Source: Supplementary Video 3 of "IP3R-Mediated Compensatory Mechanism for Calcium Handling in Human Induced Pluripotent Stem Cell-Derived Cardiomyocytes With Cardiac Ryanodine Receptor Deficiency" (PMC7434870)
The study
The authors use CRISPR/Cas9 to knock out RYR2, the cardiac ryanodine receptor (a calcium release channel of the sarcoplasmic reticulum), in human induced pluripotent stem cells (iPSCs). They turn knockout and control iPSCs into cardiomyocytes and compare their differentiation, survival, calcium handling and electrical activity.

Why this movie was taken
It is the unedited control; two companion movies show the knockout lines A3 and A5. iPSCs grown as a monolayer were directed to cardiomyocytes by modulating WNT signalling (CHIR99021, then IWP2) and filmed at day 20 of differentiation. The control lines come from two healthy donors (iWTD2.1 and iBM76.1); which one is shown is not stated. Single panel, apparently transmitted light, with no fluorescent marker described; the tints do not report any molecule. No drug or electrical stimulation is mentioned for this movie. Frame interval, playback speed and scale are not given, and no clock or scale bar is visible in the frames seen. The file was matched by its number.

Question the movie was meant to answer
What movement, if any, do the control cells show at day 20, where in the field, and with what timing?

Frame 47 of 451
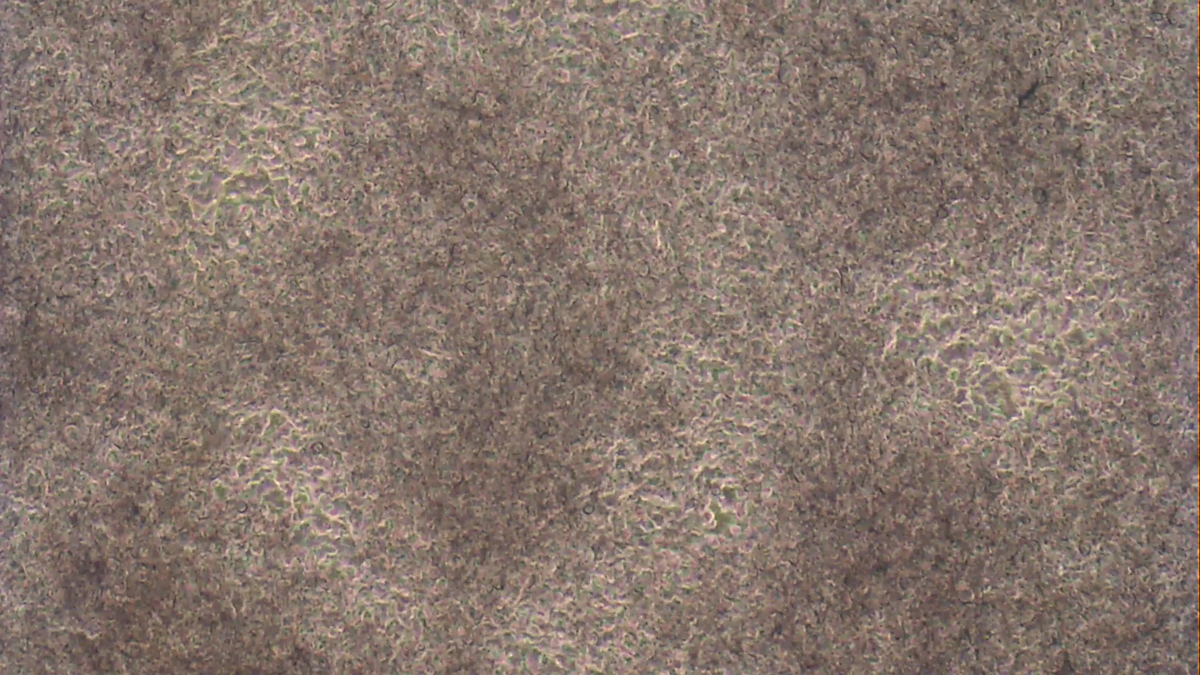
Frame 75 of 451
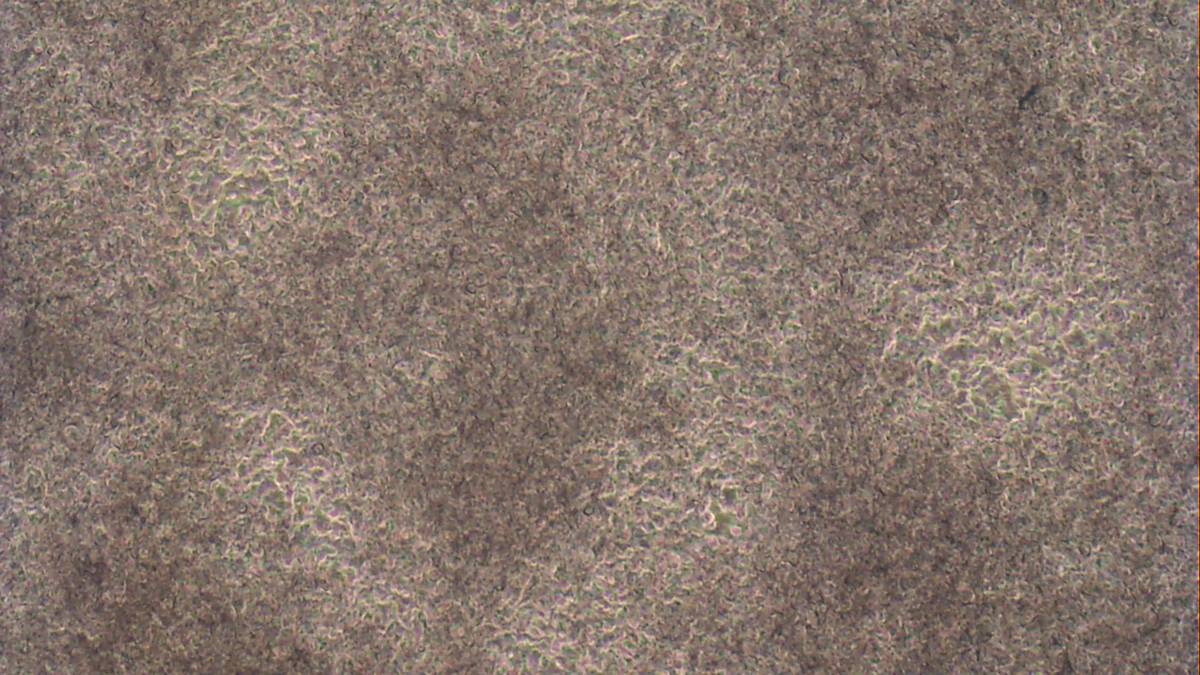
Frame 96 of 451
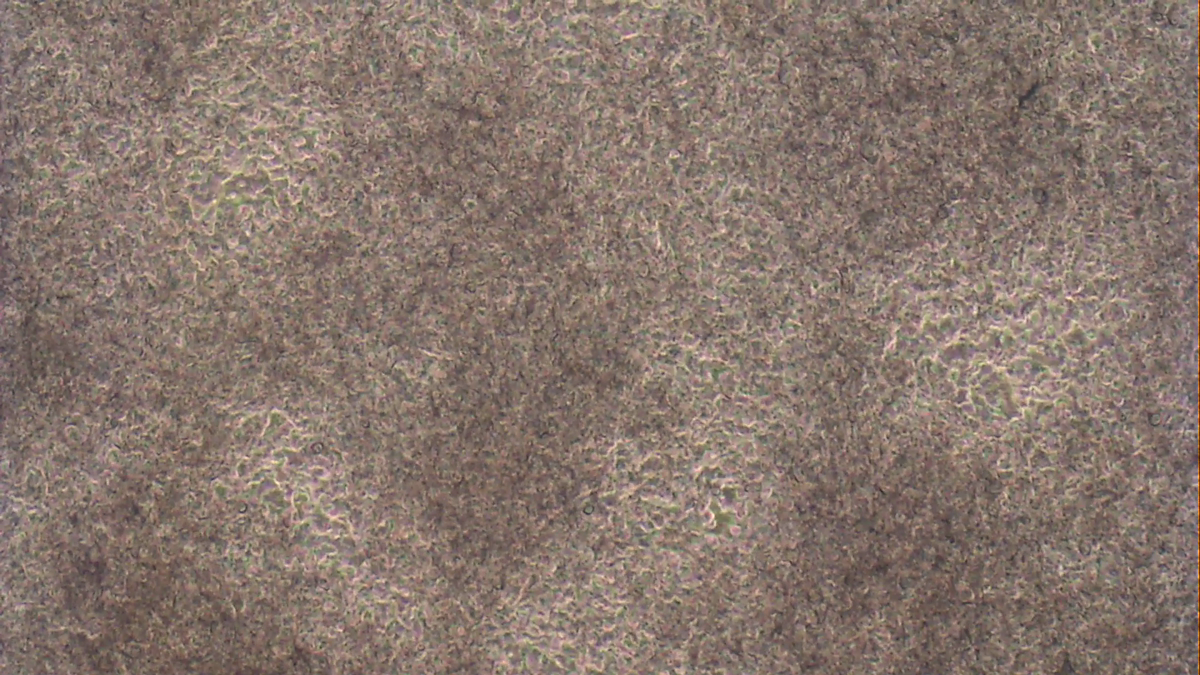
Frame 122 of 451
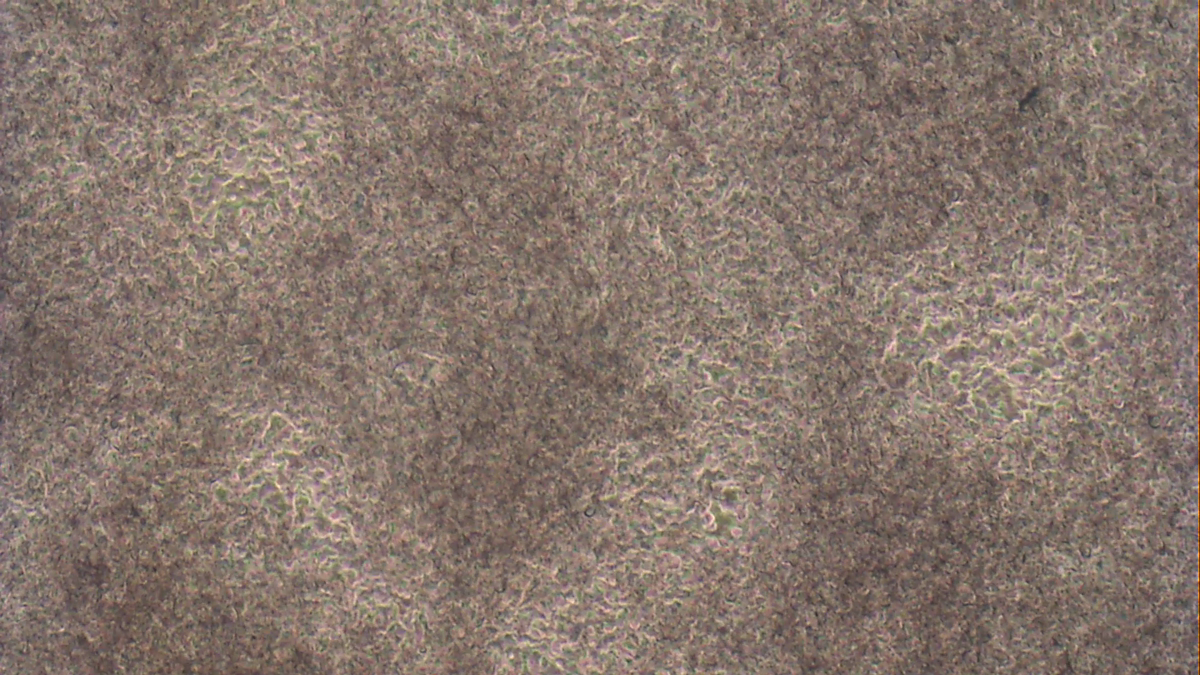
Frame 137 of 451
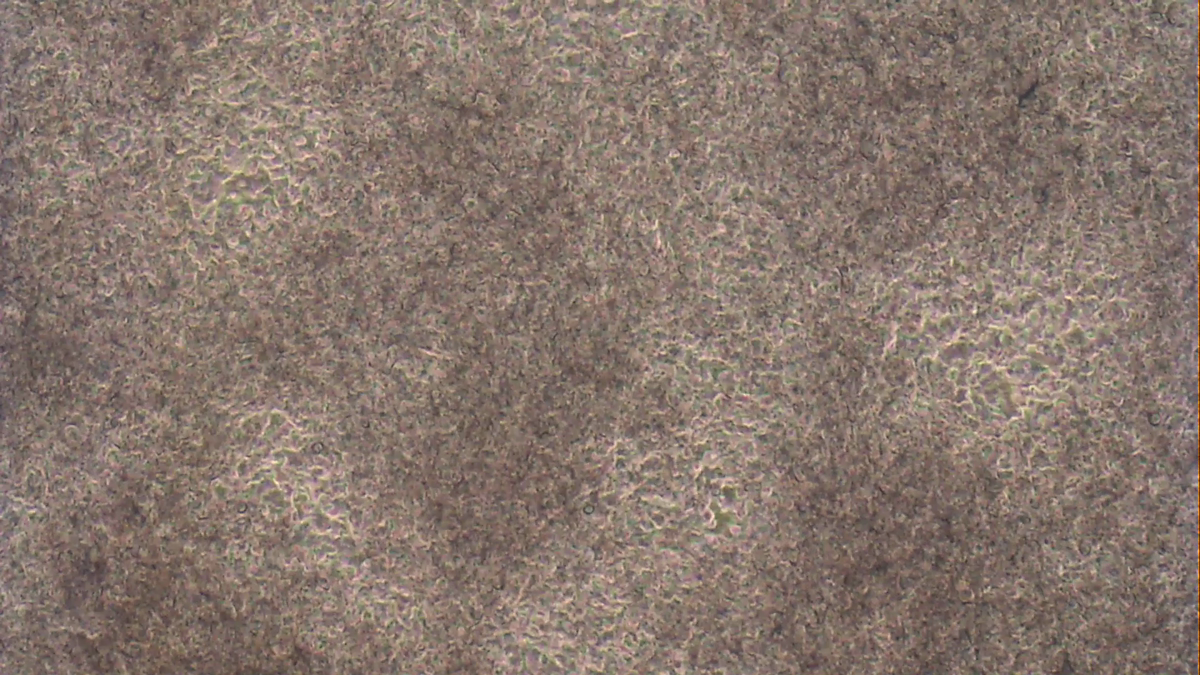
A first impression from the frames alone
Every beat has two opposite swings: the tissue passes its resting position and is held displaced on the other side before relaxing. Seen: in all ten beats the field is first pulled toward the pale island below the strand. It crosses rest about 7 frames after onset, is drawn the other way until about frame 13 of the beat, and is at rest by about 24. The first displacement is typically a quarter of one percent of field width and the second about a sixth. Established: myosin shortening followed by elastic recoil in a heavily damped, attached layer should return to rest without a large overshoot. Inference: two groups of cells probably win the pull in turn, because they activate at different times or because one holds calcium and force longer. The second group may lie partly outside the view, since the field widens slightly in that phase. A late-relaxing population would be a hidden difference in calcium clearance or action potential duration within one control culture. It would also make any single-point contraction trace misleading when compared with RYR2 knockouts.

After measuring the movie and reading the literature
Heart cell sheet swings both ways each beat
In all ten beats filmed in one control dish, a sheet of human heart cells is pulled one way and then past its resting place the other way, probably because neighbouring areas shorten most at different moments, as already described for heart-cell layers on hard plastic.

What cannot be tested comes first. There is no calcium, voltage or wider view, and one field of one control culture, so why the sheet moves as it does remains inferred.

What is seen is firm. In 10 of 10 beats the field moves down by 2.6 px and then up past rest by 1.6 px, with a spread of about 0.1 px. The first reader's timing holds. The tracker recovers imposed shifts and is quiet at rest. The second swing is strong at top and right but slight at lower left, so "almost the whole sheet" is too wide. Repeated frames blur timing by about 1.6 frames but cannot reverse motion.

Position and deformation behave differently. In each beat, 197-207 of 218 well-strained patches deform once, up and down, although most patches are displaced both ways. A simulated sheet that simply rebounds deforms both ways in 218 of 218 patches. Strain peaks at +10 to +13 frames in every beat, during the second swing, so the tissue is still under tension and not recoiling. The contraction map also shifts within the beat: early and late maps correlate only 0.23 though each is highly reproducible, and the early-shortening patches peak about six frames before the late ones. The top edge is pushed toward the rest of the field and then drawn away in 10 of 10 beats.

Some measurements cut the other way. Once the rigid shift is removed the two patterns no longer oppose (cosine near 0), and with the affine part removed they weakly agree. The reversal is therefore bulk drag plus one stretch axis, not a sheet of local reversals. A shift of dish or camera is not fully excluded, since no fixed mark was found, but it cannot explain the reversing top-to-bottom difference. The spatial trend in strain timing is weak, and some tilt or focus change may add.

My reading, about 75%, is that neighbouring regions shorten unequally in time and drag the rest, partly from outside the view. This supports the first reader's two groups. The added claim of slow calcium clearance or long action potentials is untested; uneven force and adhesion, or conduction delay, would serve as well.

The field-wide reversal appears in 0 of 2 knockout movies, though the A3 mean swings back slightly. Different fields, so nothing follows about RYR2.

The paper uses the movie only to show beating; the figures and supplements opened show no motion analysis. Beat-constant multi-phase contraction on rigid plastic, with a mechanical cause, is published (PMC9299844). What remains new is small: a coherent signed reversal with single-humped strain, and the caution that displacement at one point is not contraction.

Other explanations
1. Passive rebound of the sheet: about 3%; strain is near its maximum in the second swing and single-humped, unlike the simulated rebound. 2. Rigid shift of dish, stage or camera on top of ordinary contraction: about 7%. No fixed object in the view was found to exclude it, and removing the rigid part removes most opposition. Against it: motion is beat-locked, uneven, and the top-to-bottom difference itself reverses in 10 of 10 beats, which a rigid shift cannot do. 3. Focus or tilt change: about 5% as main cause; match quality falls to about 0.8 at peak, so a contribution is possible. Tissue-level causes of the unequal timing cannot be separated here; rough shares within the accepted explanation: 4. uneven force and adhesion on rigid plastic with near-uniform excitation, as in PMC9299844, 50%; 5. conduction delay across the well, 35%; 6. a population with slower calcium clearance or longer action potential, the first reader's stronger claim, 15%. 7. Repeated frames or coding: rejected; repeats delay motion but cannot reverse it.

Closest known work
Nearest: PMC9299844 (opened, passages), J Physiol 2021. hiPSC-CM monolayers on glass or plastic show one or several contraction peaks per beat, constant from beat to beat and varying with place, despite near-identical action potentials; almost lost on detachment or soft gel. Their model has strong cells shortening while neighbours are stretched, then the balance shifting. Same: cell type, rigid plastic, multi-phase motion, mechanical tug-of-war. Left as new: the signed displacement reverses coherently over most of one view while local strain stays single-humped; the passages read report peak counts and amplitudes, not signed direction. PMC7511828 (opened, passages): hiPSC-CM sheets where contraction starts at several sites not in electrical order and the centre may be passively stretched; no reversal in the passages read. PMC6895104 (opened, passages): strain maps with several contraction origins at different times; no reversal in the passages read. PMC13492994 (opened, passages): strain asynchrony metrics in cardiac microbundles, a different format. PMC6224482 (opened, passages): motion tracking in whole hearts, only methodologically related.

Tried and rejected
Absolute frame difference shows two bumps but no direction. Displacement modes: a two-signed bulk mode (73%) and a single-humped deformation mode (22%), later replaced by direct strain. A simple early-to-late gradient across the view is weak. Reversal of local, non-affine motion was tested and not found. The knockout contrast is not claimed. Seven literature searches, open papers only, gave no paper on signed field-wide reversal; this is a limited search.

